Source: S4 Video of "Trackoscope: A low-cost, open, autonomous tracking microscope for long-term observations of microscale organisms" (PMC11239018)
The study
The authors build a cheap motorised microscope that follows one moving organism by image tracking and keeps it in view, and test it on ciliates, amoebae, tardigrades and brine shrimp larvae.

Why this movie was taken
It shows a slow-moving single cell, Amoeba proteus (about 450 µm), in two settings: at the air-water interface and on a confined glass slide. Cultures were bought, diluted in spring water and kept at about 24°C. No genetic change, drug or fluorescent marker is mentioned; the microscope uses ring-light illumination. Paramecium are also present in at least one track. The optics move to follow the cell, so background shift can be stage motion. The file opens with a title card; the last segment is labelled as a zoomed-out iPhone view of Amoeba at the air-water interface, moved manually by hand, at 8x speed. The layout and playback speed of the middle segments are not known to us. The paper's tracks last 1 to 1.5 h; no scale bar or clock is visible in the two frames checked.

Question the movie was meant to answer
How do the shape and movement of Amoeba proteus compare between the two settings?

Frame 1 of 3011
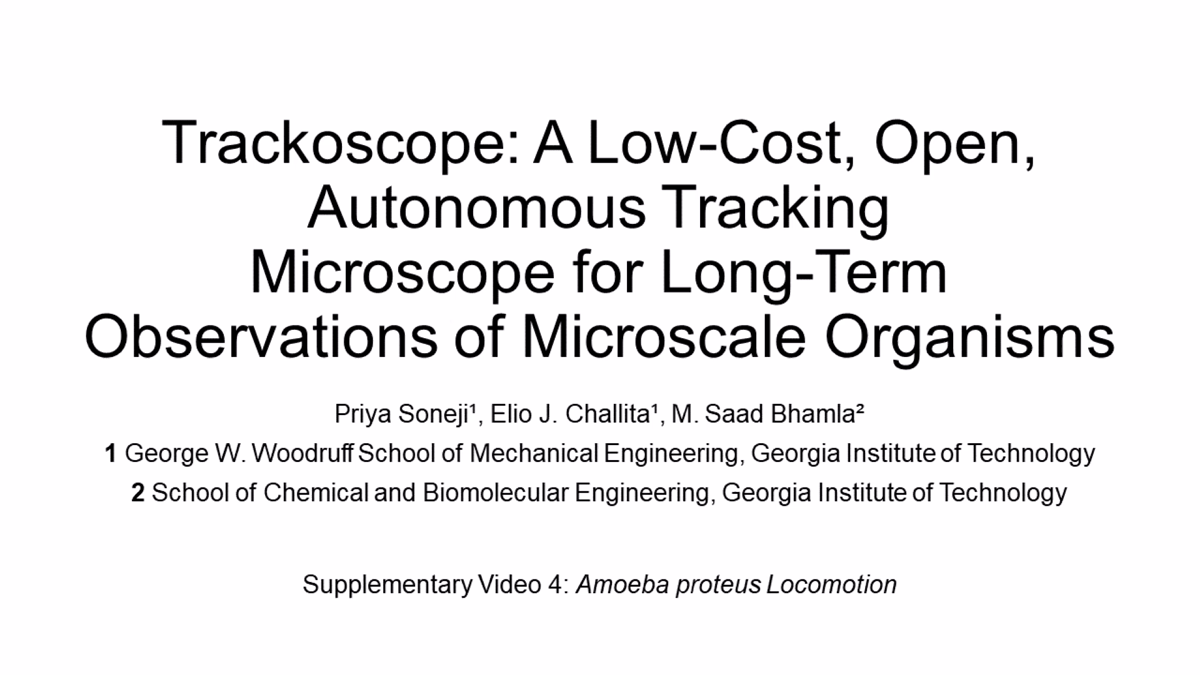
Amoeba proteus is a single giant cell, about 450 µm here, that moves by remodelling its own body. From other work, a fluid, granular endoplasm streams through a stiffer tube of gelled ectoplasm, beneath a membrane backed by an actin-myosin cortex. Cortical contraction is thought to pressurise the endoplasm and drive it into advancing pseudopods, where it turns outward and gels into new tube wall; at the rear, the uroid, the wall contracts and liquefies to resupply the stream. How much of the force arises at the rear and how much near the front is still debated. Flow becomes travel only if the cell grips something, so adhesion matters as much as contraction. A contractile vacuole expels the water that enters by osmosis in fresh water.

The movie compares the cell at the air-water interface with the cell confined on a glass slide. My expectation is that glass contact favours a flattened cell with one or a few dominant pseudopods and directed travel, while weak support lets pseudopods radiate with less net progress. No drug or mutation is mentioned, so the physical setting is the main intended difference.

No cell is visible yet: this opening card only names the subject, "Amoeba proteus Locomotion", so the amoeba's starting state is still unknown.

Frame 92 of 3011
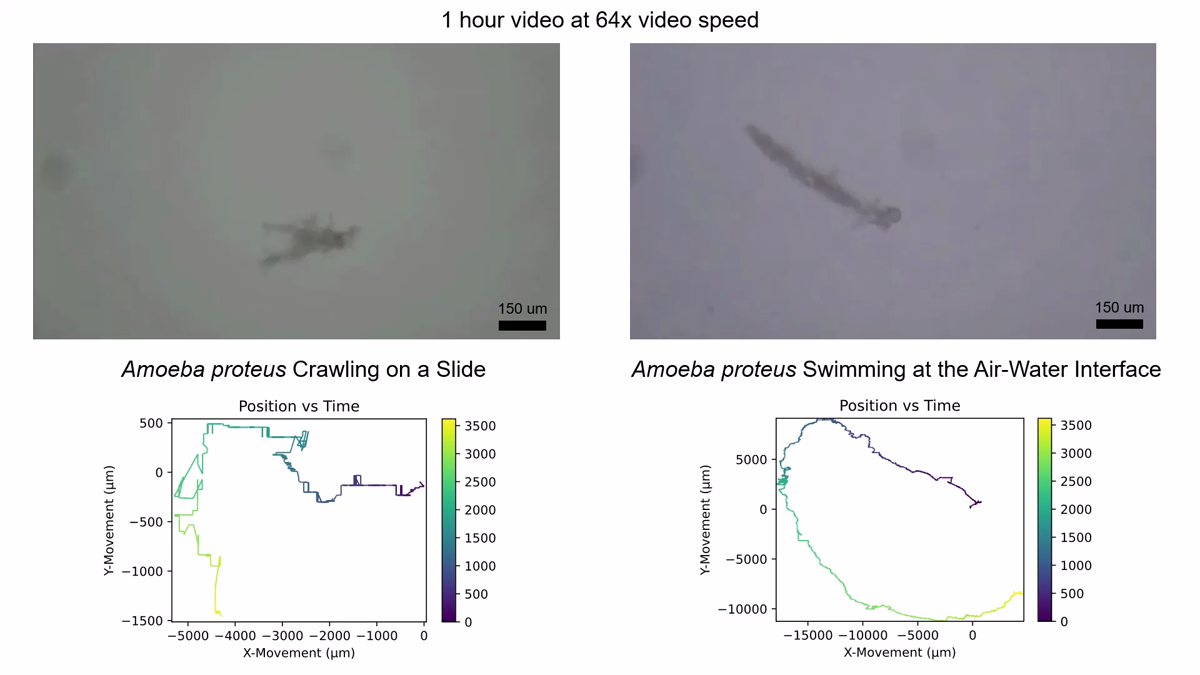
The two amoebae are organising their cytoplasm differently, and not as I expected. The cell on glass is short and branched, roughly 340 µm by the scale bar, with two long pseudopods on one side and several stubs, so its endoplasm is probably divided among competing outlets. The cell at the air-water interface is one slender cylinder of about 575 µm with only small side projections, suggesting a single dominant stream; its knobbed end may be the uroid. This is the reverse of my earlier prediction, though one frame cannot show flow direction or a lasting shape.

The plotted tracks already cover the whole hour, to about 3,600 s on the time scale. The slide cell wanders along a path of roughly 7–10 mm to end about 4.5 mm from its start, so it averages 2–3 µm/s. The interface cell covers roughly 50 mm along a broad arc, about 15 µm/s, although it finishes only about 9.5 mm from its start. In other work A. proteus crawls at 3–6 µm/s (PMC6841717) and whole-cell speeds of 1.7–10 µm/s are reported (PMC12873120). The slide cell therefore fits crawling, while water currents probably carry the interface cell much of the way, despite the label "swimming".

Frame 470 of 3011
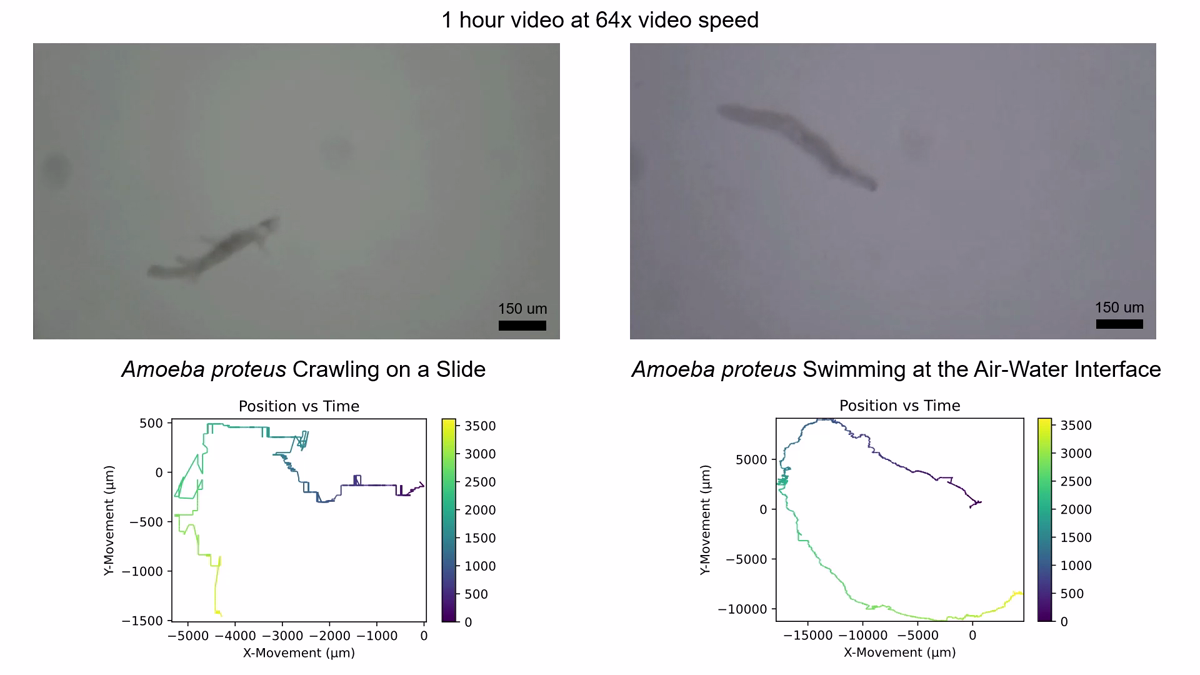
The slide amoeba repeatedly changes how it shares out its endoplasm, while the interface amoeba holds one axis. On glass, two diverging pseudopods give way to a nearly single slender body, then to several pseudopods fanning from one end, a compact star roughly 270 µm across, and finally a single axis of about 450 µm. Probably new outlets open where the cortex weakens, compete for the stream, and the losers are withdrawn as their walls liquefy. The first loser ends up at the end opposite the growing pseudopods and shrinks there, so that end is probably the uroid. New pseudopods mostly face the way the plotted track initially runs, as crawling predicts. So the branched form was only one phase of a cycle.

At the interface, the cell stays a cylinder of about 560–620 µm that only bends. Its side projections shrink and its terminal knob becomes less distinct, suggesting stable polarity with the knobbed end as uroid. If plot and image axes match, its early track runs along the body with the plain end leading, as expected for self-driven movement, though a current could align the cell too, and the plotted speed still favours drift.

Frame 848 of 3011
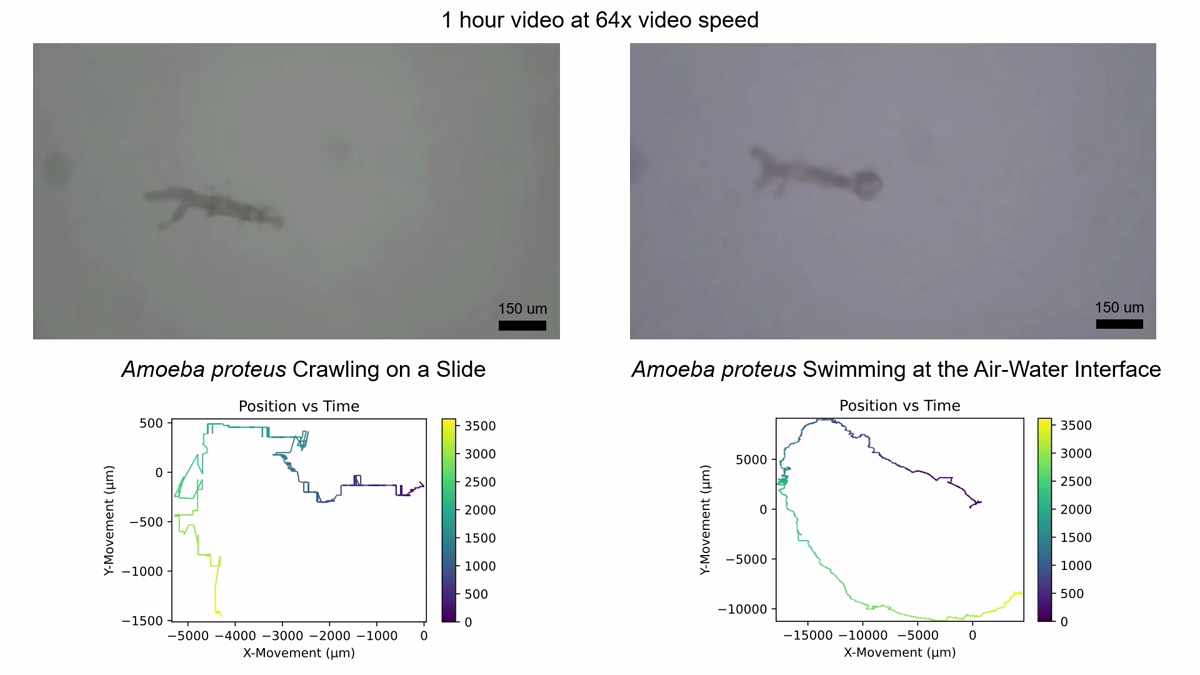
The interface amoeba gives up its single-stream form and builds what looks like a food cup. Its cylinder bends, straightens, then bends again and thickens at the bend. Within about a minute, two thick lips curve out there around a pale space and close into a ring about 90 µm across. That is how an amoeba encloses prey, but no prey is identifiable; a contracted uroid or a pseudopod seen end-on remains possible. The arm that carried the putative uroid dwindles beside the ring, and the body shortens to about 330 µm. The opposite end then re-extends, taking the cell to about 440 µm, and forks, so it probably still leads. My reading of a stably unbranched interface cell was too strong. The plotted track slows to a few µm/s at about the time the ring forms, so travel and shape may be linked, or the current may simply have slackened.

On glass, the cell shows which end is its front. It forks at one end; the lower prong's base then moves steadily along the body to the other end, where the prong shrinks, and a second prong follows the same route. If the prongs grip the glass, the body is advancing past them: new tube is built at the forking end while the tapered end is consumed. Front-rear polarity therefore outlasts individual pseudopods.

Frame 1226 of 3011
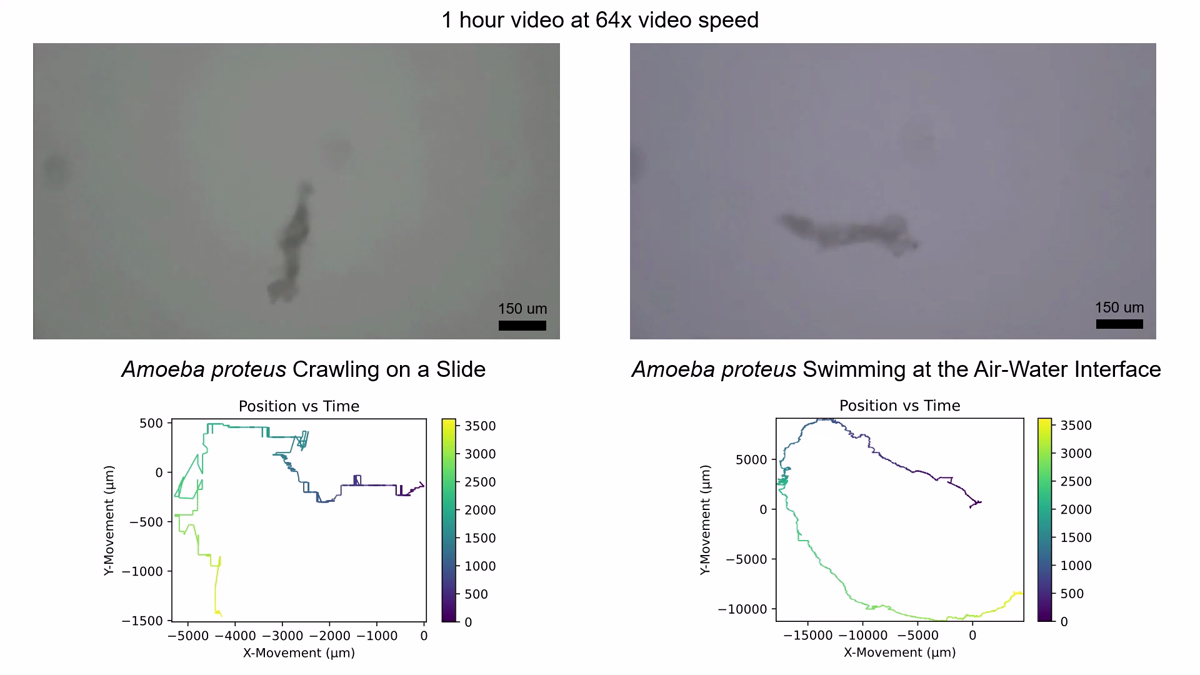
Both amoebae pass through a compact state and then send out one new front. On glass, the cell first elongates as a nearly single body of about 520 µm, then shortens to a branched clump of about 280 µm. A pseudopod beside the old front tip captures the stream and grows roughly at right angles to the old axis, while the slender former tail draws in as a crumpled mass that stays at the back. The cell ends about 400 µm long. So it has steered: its front was replaced by a neighbour, but its rear stayed the rear.

At the interface, the ring-shaped mass narrows at its neck and shrinks, as a resorbed uroid or an emptied food cup would. A separate pale dome, over 100 µm across, then bulges near the opposite end as the body contracts to about 300 µm. It seems too large for a contractile vacuole; a granule-poor lobe or a second fluid-filled cup are my best guesses. One slender arm then grows away from this mass, and the dome shrinks behind it, until the cell is again about 450 µm long. The growing arm is probably the new front and the lobed mass the uroid.

The plotted track stays slow, a few µm/s, through most of this compact phase and speeds up to about 20 µm/s around the time the cell re-extends. One cell cannot show whether shape or current is the cause.

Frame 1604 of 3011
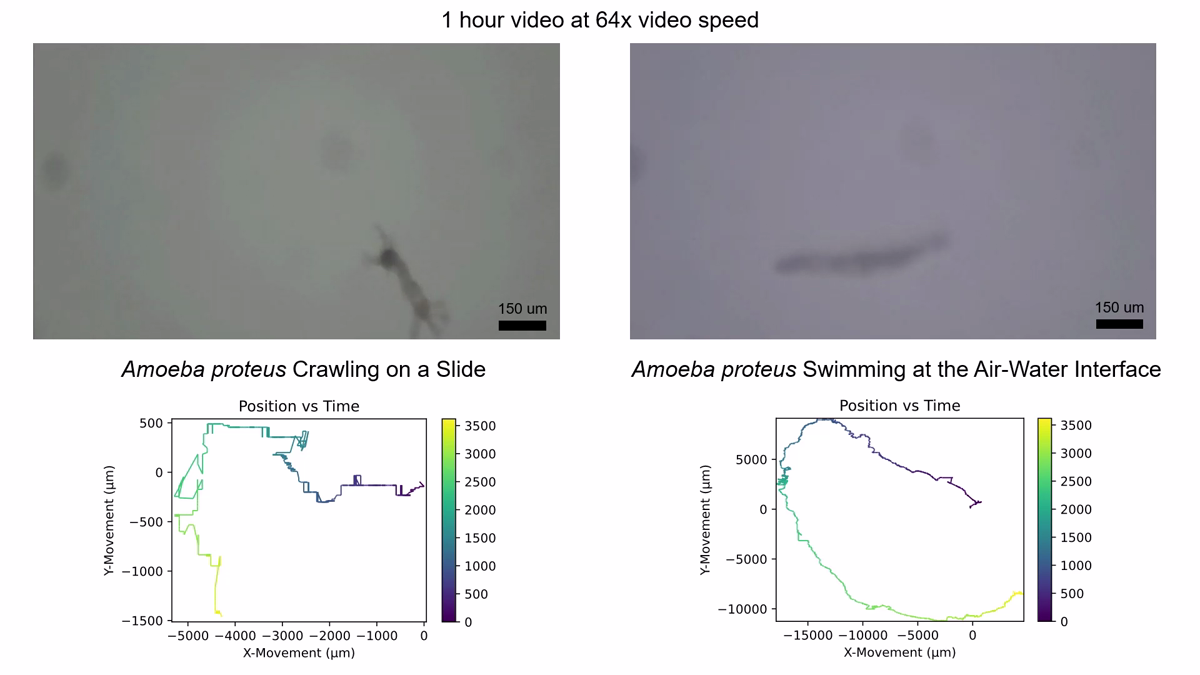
The two amoebae diverge again: the slide cell keeps splitting its endoplasm among outlets, while the interface cell returns to a single axis. On glass, the cell contracts into a stubby clump about 270 µm long, then extends again, with two or three slender pseudopods fanning from one end and a narrow knob, probably the uroid, at the other. The outer pseudopods of this fan are then left behind: their bases approach the rear, where they hang as withdrawn processes while a new front fork opens. One prong of that fork meets the same fate, ending as a thin process on a dense rear mass about 70 µm across. Although the cell looks branched at both ends, the rear branches are therefore spent front pseudopods, and the dense mass fits a contracting uroid. Polarity persists while individual pseudopods come and go.

At the interface, the cell resorbs its terminal lobes and lengthens from about 460 to 580 µm as a smooth, gently bending cylinder. A small side stub meanwhile shifts toward the lobed end and vanishes. Its branching was therefore temporary, perhaps because one stream recaptured the endoplasm. Granule flow is not resolved, but a shrinking lobed end opposite a smooth one suggests the smooth end leads.

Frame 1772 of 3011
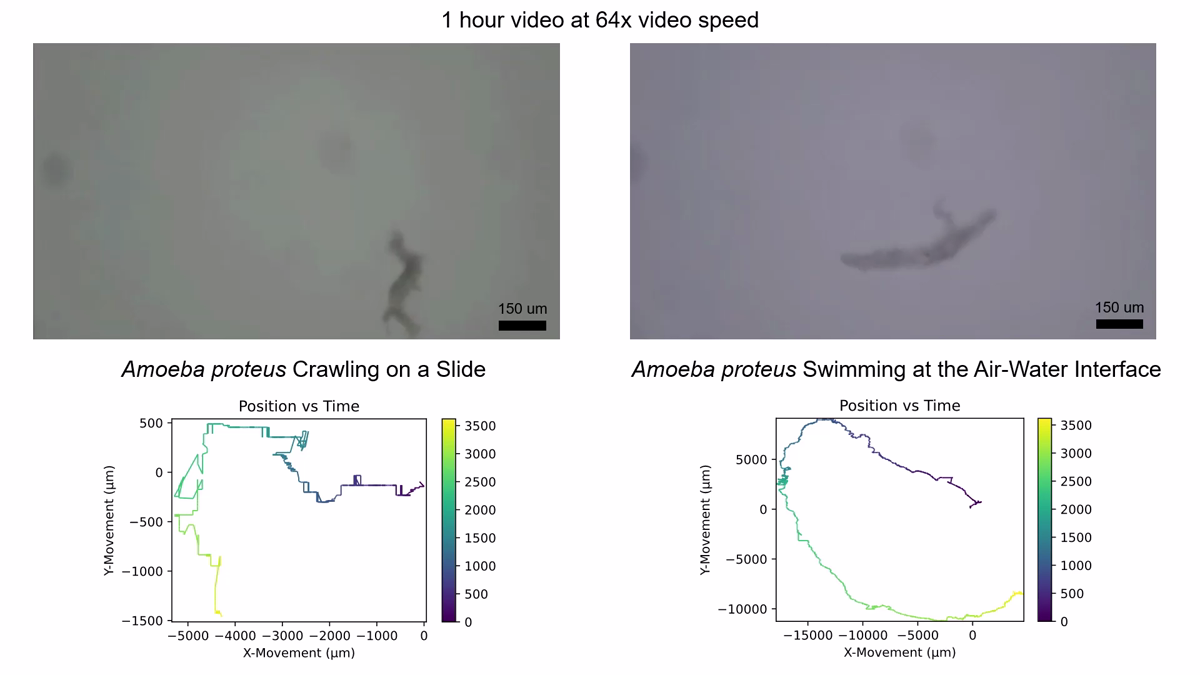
The interface amoeba opens a side outlet without surrendering its main axis. Just behind one end its smooth cylinder puts out one slender pseudopod, which reaches about 100 µm, then stops lengthening, thins and crumples. The branch's base shifts from roughly one quarter to three quarters of the way along a body of about 500 µm, so it approaches the far end. If the branch marks a fixed point in the gelled wall, the end it started near is being built while the other is consumed, giving the best clue yet to front and rear. At 64x and an assumed 30 frames per second, the shift is just under 2 µm/s, typical of crawling and far below the plotted average, which supports drift. The plotted track in these last minutes also heads toward the cell's consumed end, if plot and image axes match as they appear to for the slide cell. That is opposite to what its own motor should do. The branch sliding over the surface is an alternative.

On glass, the dense mass disperses and its thin processes vanish, leaving a blunt knob, while pseudopods fan from the opposite end and reduce to a fork. The rear keeps contracting as the front keeps opening outlets, so the same polarity persists to the end of this recording.

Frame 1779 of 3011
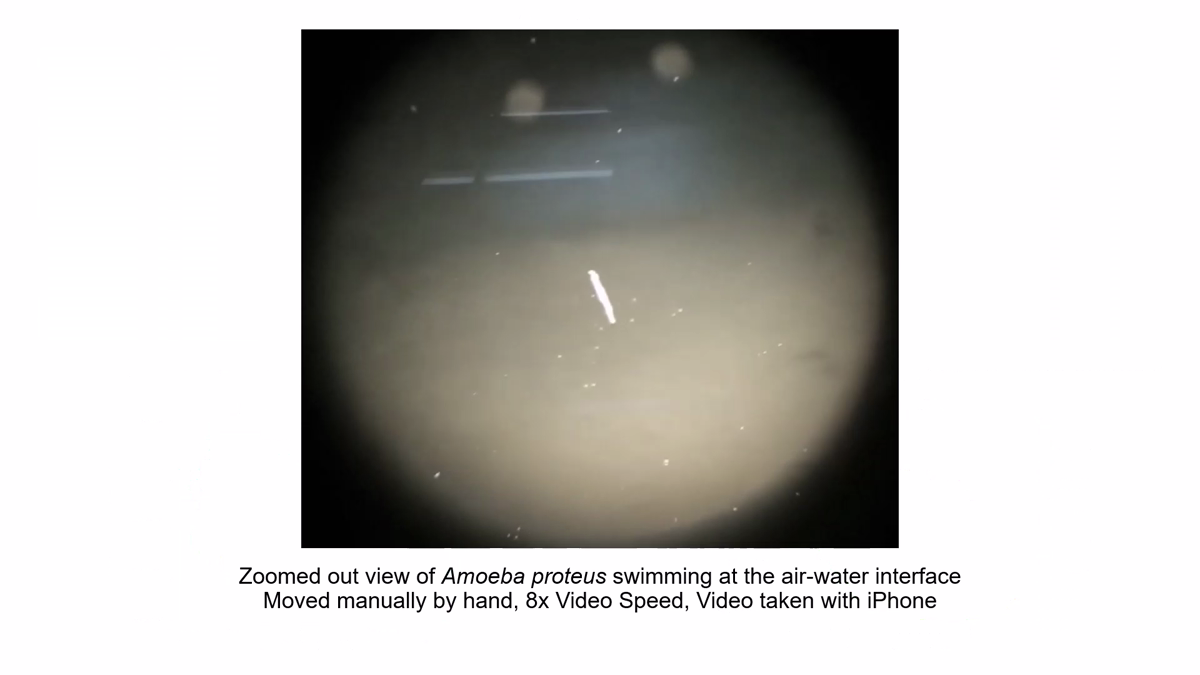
The movie now cuts to a separate recording, so this is not a change in the earlier cells. An amoeba at the air-water interface, not necessarily the same one, again holds a single axis: it is a straight, unbranched rod roughly six to seven times longer than wide, with one end slightly knobbed. That suggests one dominant endoplasmic stream is a common state at the interface, although thin pseudopods could be lost at this low magnification. The cell shines against its surroundings, probably because its crystals and granules scatter the light.

The wider view offers a better test of drift. Small bright particles, perhaps debris or other microbes, surround the cell. If passive ones travel with it, a surface current is carrying both; if the amoeba passes steadily among them, it is propelling itself. Because the view is moved by hand, only motion relative to those neighbours counts. One frame of this segment cannot yet show direction or speed.

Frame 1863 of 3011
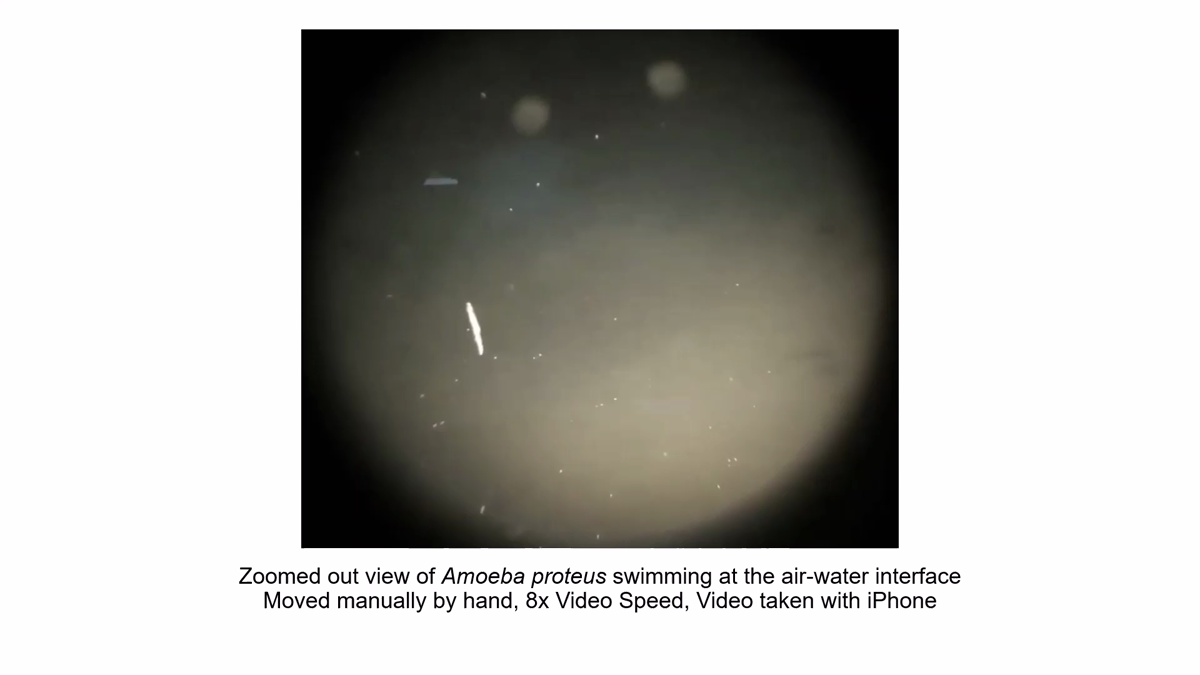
The amoeba keeps its single-axis form and travels with its surroundings, giving little evidence of self-powered swimming. Across about 22 s of real time (at 8x and an assumed 30 frames per second), it shifts by more than two body lengths, but nearby bright particles shift in the same direction by almost exactly the same amount. The difference between cell and particles over the whole interval is less than a tenth of a body length, so a crawl of more than about 2 µm/s is unlikely.

The soft round marks in the field shift by only about half a body length, and not in the cell's direction. Most of the shared motion is therefore probably water or surface film moving past them, with a smaller adjustment by hand. This fits my drift explanation for the fast interface track.

The cell stays straight, unbranched and nearly constant in length, so no new outlet is visible. Its gelled ectoplasm probably maintains the rod while endoplasm streams inside, but that flow is unresolved.

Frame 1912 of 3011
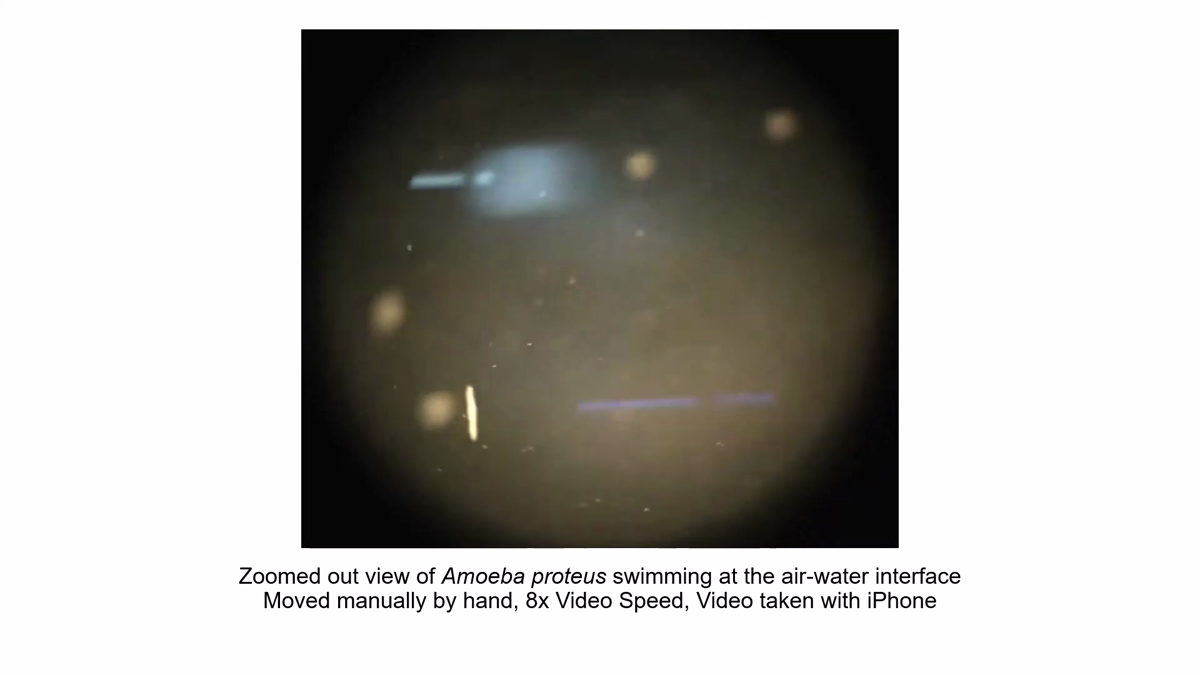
The amoeba is being carried through the dish while holding its rod shape, so its fast travel here is mostly not crawling. The soft round marks keep their positions while cell and small particles slide past. Later the marks jump together with nearly unchanged spacing, and the cell jumps by a similar amount while the lamp reflections stay put, so the marks probably belong to the dish and that jump is the hand moving it.

Relative to these marks, the cell moves about two body lengths in the first 9 s or so (assuming 30 frames per second). That is about 100 µm/s for a cell of this size, far above any crawl, and largely sideways to its long axis, whereas a streaming front should advance along it. It also turns about 10°, perhaps in shear. Surface flow is the likeliest driver.

Its unchanged length and lack of branches suggest intact gelled walls. A second, bent body, briefly visible, could be another amoeba or a fibre.

